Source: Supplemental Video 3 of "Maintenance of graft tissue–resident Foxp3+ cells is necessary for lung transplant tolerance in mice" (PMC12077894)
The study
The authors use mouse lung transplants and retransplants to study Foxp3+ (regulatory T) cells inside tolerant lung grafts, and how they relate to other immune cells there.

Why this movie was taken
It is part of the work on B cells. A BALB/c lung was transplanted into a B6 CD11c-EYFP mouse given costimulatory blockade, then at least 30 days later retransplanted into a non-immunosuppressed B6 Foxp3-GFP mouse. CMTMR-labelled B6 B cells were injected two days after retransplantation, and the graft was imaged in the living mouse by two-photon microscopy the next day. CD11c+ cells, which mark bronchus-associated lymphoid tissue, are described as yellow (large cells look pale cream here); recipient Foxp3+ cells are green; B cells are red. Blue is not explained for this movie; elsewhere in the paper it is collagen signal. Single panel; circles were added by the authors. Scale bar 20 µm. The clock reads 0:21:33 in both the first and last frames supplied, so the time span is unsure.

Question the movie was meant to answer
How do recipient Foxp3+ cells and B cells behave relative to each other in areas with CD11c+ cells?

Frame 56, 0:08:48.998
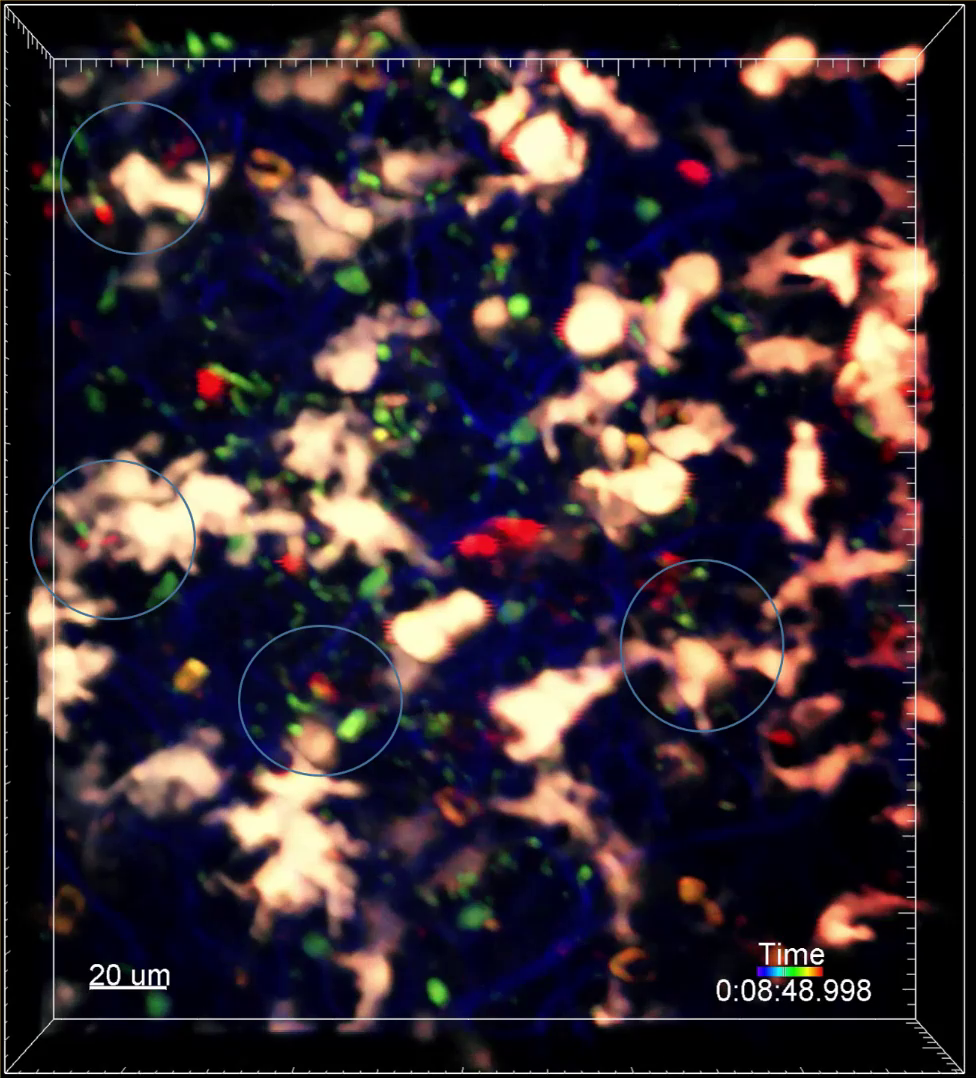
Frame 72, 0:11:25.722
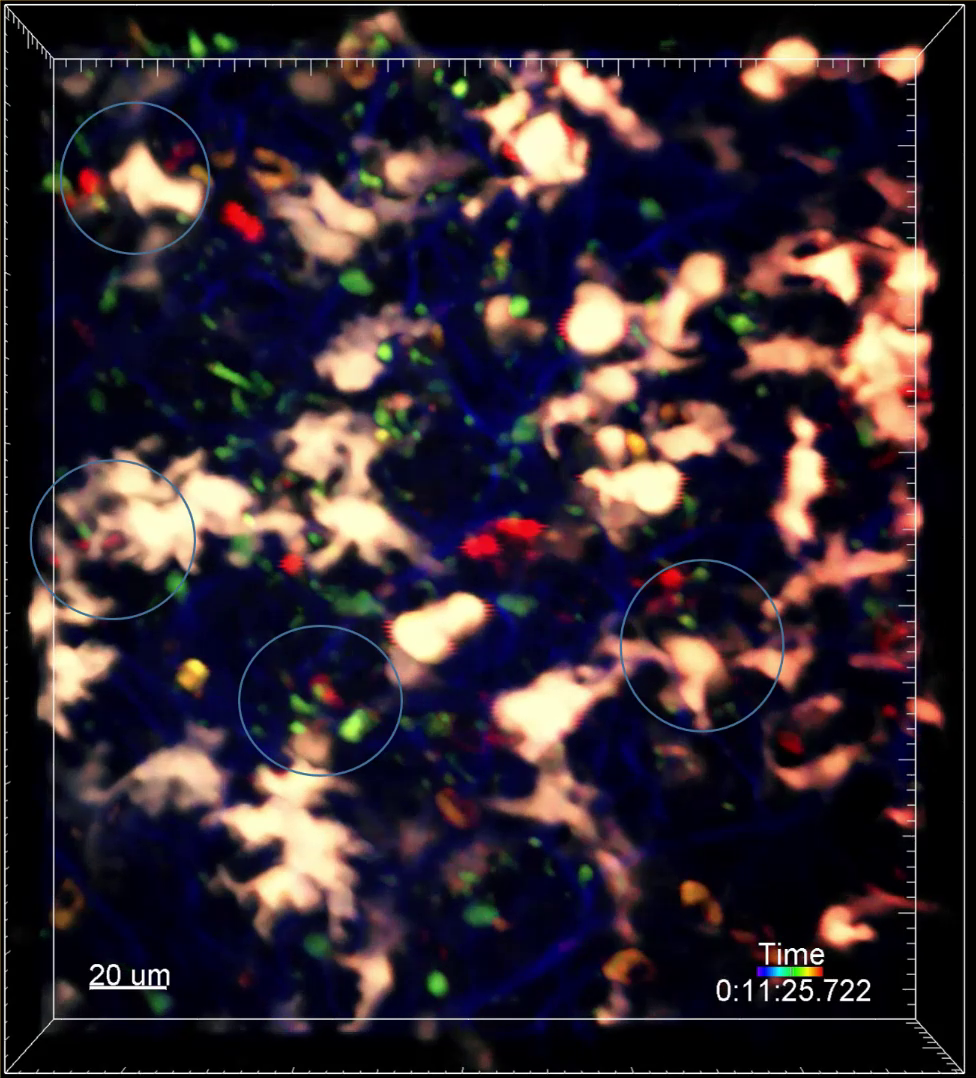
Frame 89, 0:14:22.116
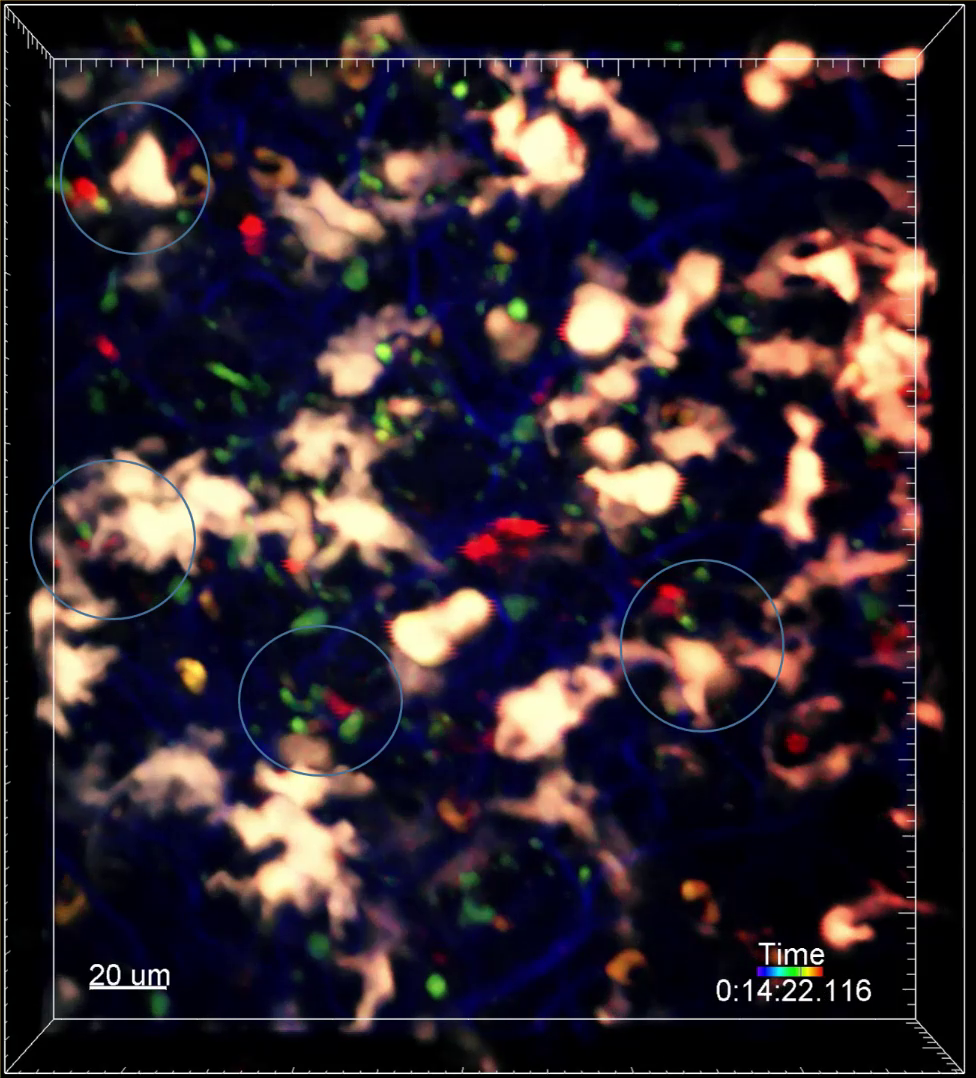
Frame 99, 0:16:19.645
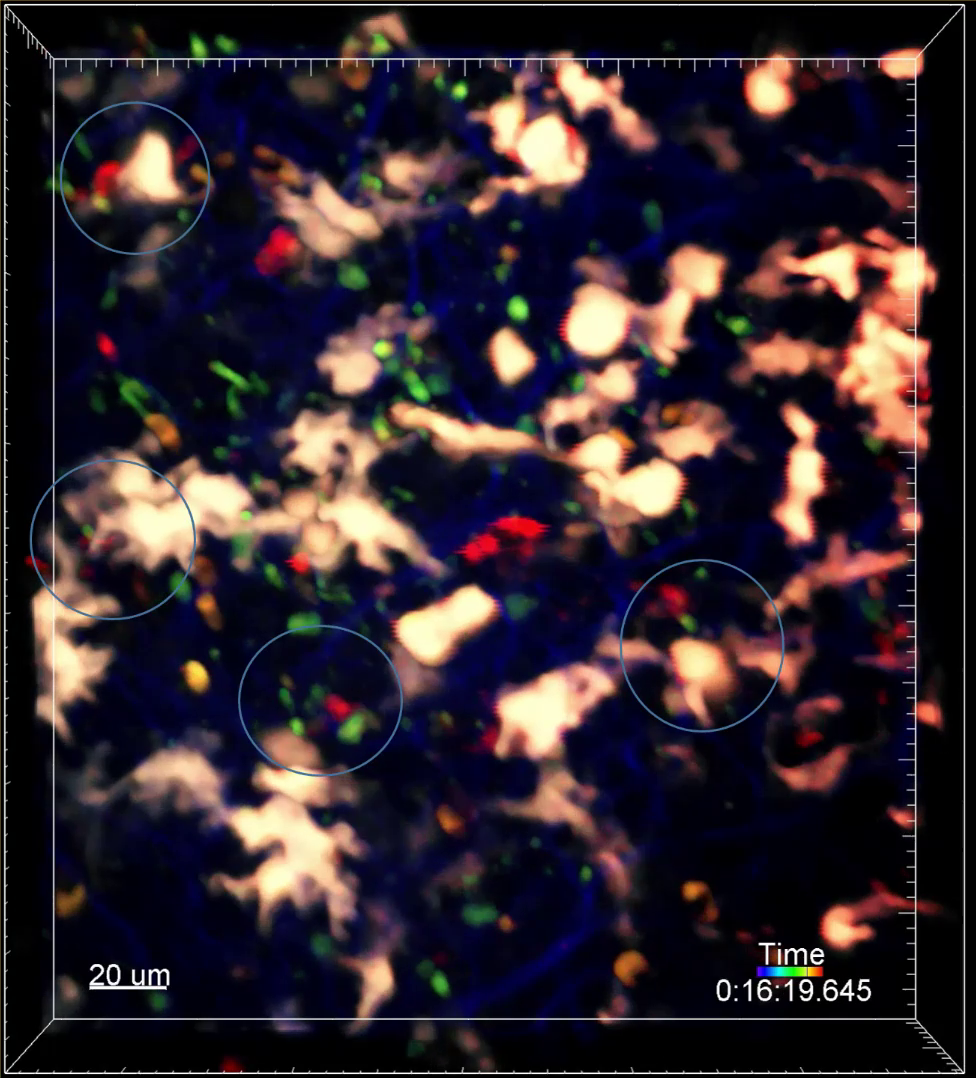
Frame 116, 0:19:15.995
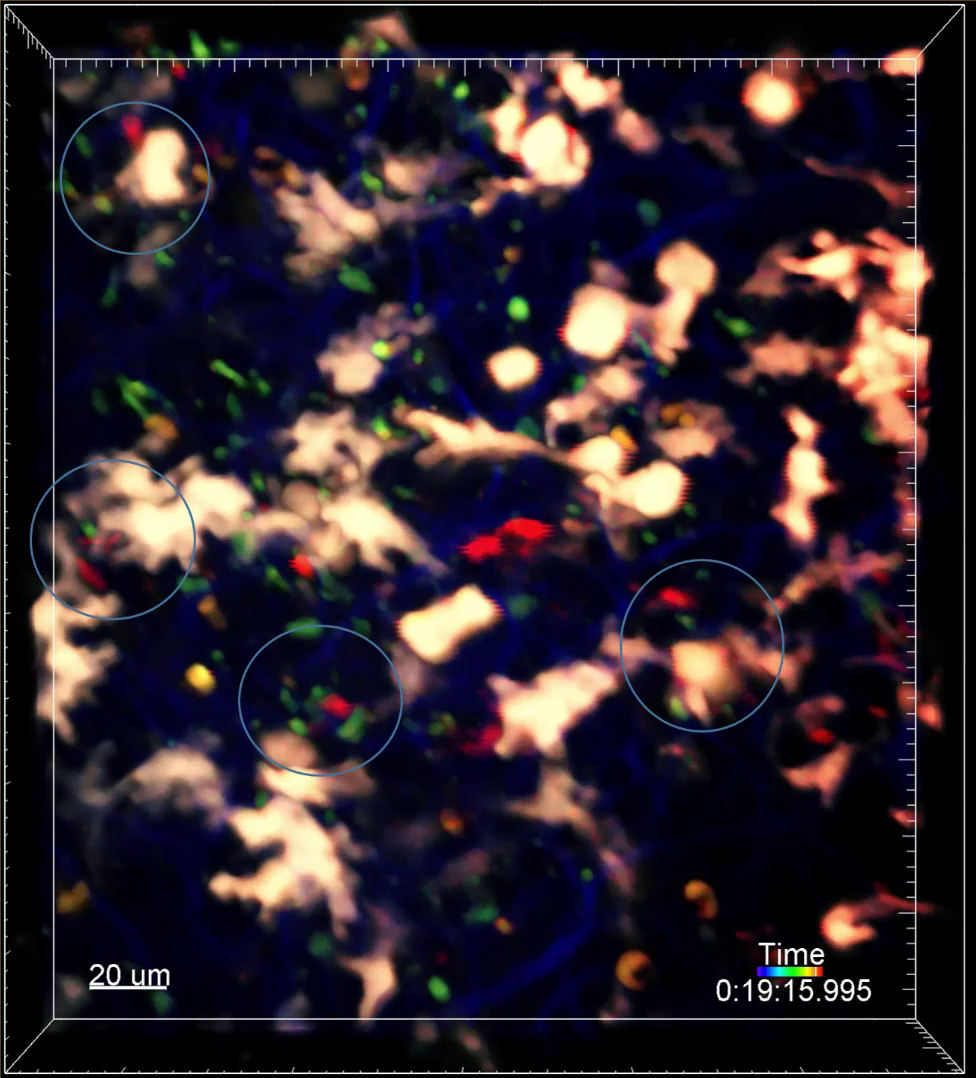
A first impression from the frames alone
B cell swaps one Foxp3+ partner for another inside the same small niche. Frames: the B cell overlaps a small stationary Foxp3+ body from about 7:50, stretches near 12:24, slides about 5 µm and stays almost against a larger Foxp3+ cell to the end. Other B cells crawl freely in the same field. Inference: local adhesion, chemokine or antigen holds the B cell within a Foxp3+ cluster while single contacts turn over, so regulation could be serial. The smaller body may not be a whole cell.

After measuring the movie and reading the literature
B cell moves in steps between green bodies
In a tolerated mouse lung graft, one labelled B cell crept about 10 micrometres in two short moves and parked beside a large green (Foxp3-reporter) cell, but it still lay, in projection, about a micrometre from the small green body it supposedly left, so a swap of partners is not shown.

The tests that would decide this could not be made: contact in depth, a clean control for confinement, and any intervention. What follows rests on one cell in one rendered projection.

The movement is real. The red cell is in the circle from the first true time point (frame 7); frames 1-6 only repeat the last one. It sits nearly still, moves at about 1.7 µm/min in frames 49-60, pauses over a small green body, stretches and moves at about 1.4 µm/min in frames 77-88, then parks. It travels 10 µm while both green bodies hold position, so drift does not explain it. It arrives before the small tissue jump at frames 91-92.

The swap is not shown, in 1 of 1 event. The gap to the large body closes from 7.4 to 1.1 µm, but the gap to the small body ends at 1.3 µm, much as it began at 1.1 µm. One neighbour is gained; loss of the other is not seen. Late measurements of the small body may include its neighbours.

Whether the small body is a cell is open. It is 3-4 µm wide. All 34 tracked bodies under 4 µm were immobile, but so were 6 of 8 large ones, so stillness does not settle it. The large body dims just as the red cell arrives, which leaves room for a change of depth.

Crowding explains much of the proximity. The same mask placed randomly nearby is within 1.5 µm of green 53% of the time; the cell was so at 15 of 23 sampled times. Late on it was so at 9 of 9 times and near two bodies at 7 of 9, above the local 13%, so true adhesion beside the large cell remains possible.

The control for confinement is weak and leans against my reading. Of 7 other red tracks with little CD11c overlap, 5 travelled farther than this cell, and the still objects that last the movie sit on CD11c rims. Holding near Foxp3+ cells is therefore untested, neither shown nor refuted; adhesion, chemokine and antigen are untested too.

The paper reports prolonged Foxp3+/B-cell interactions here, and Figure 5A arrows a contact at this position. Regulatory T cells probing B cells and stop-go movement of T cells in lung are published. The other two movies contain no B cells. The best account, at about 55%, is ordinary stop-go crawling in a crowded patch; a real contact with the large cell is the main rival.

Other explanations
1. Real lasting contact with L, or local holding beside it (about 25%). For: gap about 1.1 µm, position SD 0.24-0.28 µm after frame 92, 5 of 7 cleaner tracks travel farther, and the authors arrow a contact here. Against: one event, no depth, L dims on arrival. 2. Different depths, no contact (about 15%). For: projection, L's dimming. Against: stretching, then arrest beside L. 3. True serial swap of two Foxp3+ cells (about 5%). For: overlap with S, then arrival at L. Against: S is 1.3 µm away at the end, about as near as L, and may not be a whole cell. On S: 34 of 34 tracked green bodies under 4 µm moved less than 3 µm net, but so did 19 of 23 at 4-6 µm and 6 of 8 at or above 6 µm, L included; only 2 of 8 large ones crawled 17-24 µm. The linking limit also disfavours fast movers. So immobility does not tell fragment from cell; only small size hints at it.

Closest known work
Nearest: PMC12077894 (opened, source), same cells, reported and arrowed as prolonged Foxp3+/B-cell contact; partner exchange not described in the passages read. PMC6146081 (opened): two-photon imaging of follicular regulatory T cells probing germinal-centre B cells, with strict contact separated from about 1 µm proximity; lymph node, antigen-specific B cells. PMC5647329 (opened): CD8+ T cells in inflamed lung switch between confined and straight movement; same stop-go style, other cell type. PMC11835794 (opened): review of BALT in lung transplants; no partner swapping in the passages read. A T-B conjugate paper I tried could not be opened and is not used. Left as new: one descriptive track of a B cell pausing in a Foxp3+ patch in a graft.

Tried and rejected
Depth from colour: yellow overlap cannot separate depths. Confinement control: 14 red tracks, several on CD11c rims; the long-lasting still ones are unusable, and the 7 cleaner others lean towards this cell being slower (5 of 7), against my first reading. I had called a right-circle cell 'similar in green proximity'; it is not (within 8 px in 40% of points, versus 70% here), so it is no matched control. Small-body immobility as proof of debris: rejected, since most large bodies are immobile too. Tissue jump at 91-92 as cause of the slide: rejected, the cell reached L by frame 86. Drift as cause: rejected, S and L hold position while the cell moves 10 µm. The late-gap line in a check read wrong columns and was redone in a check.

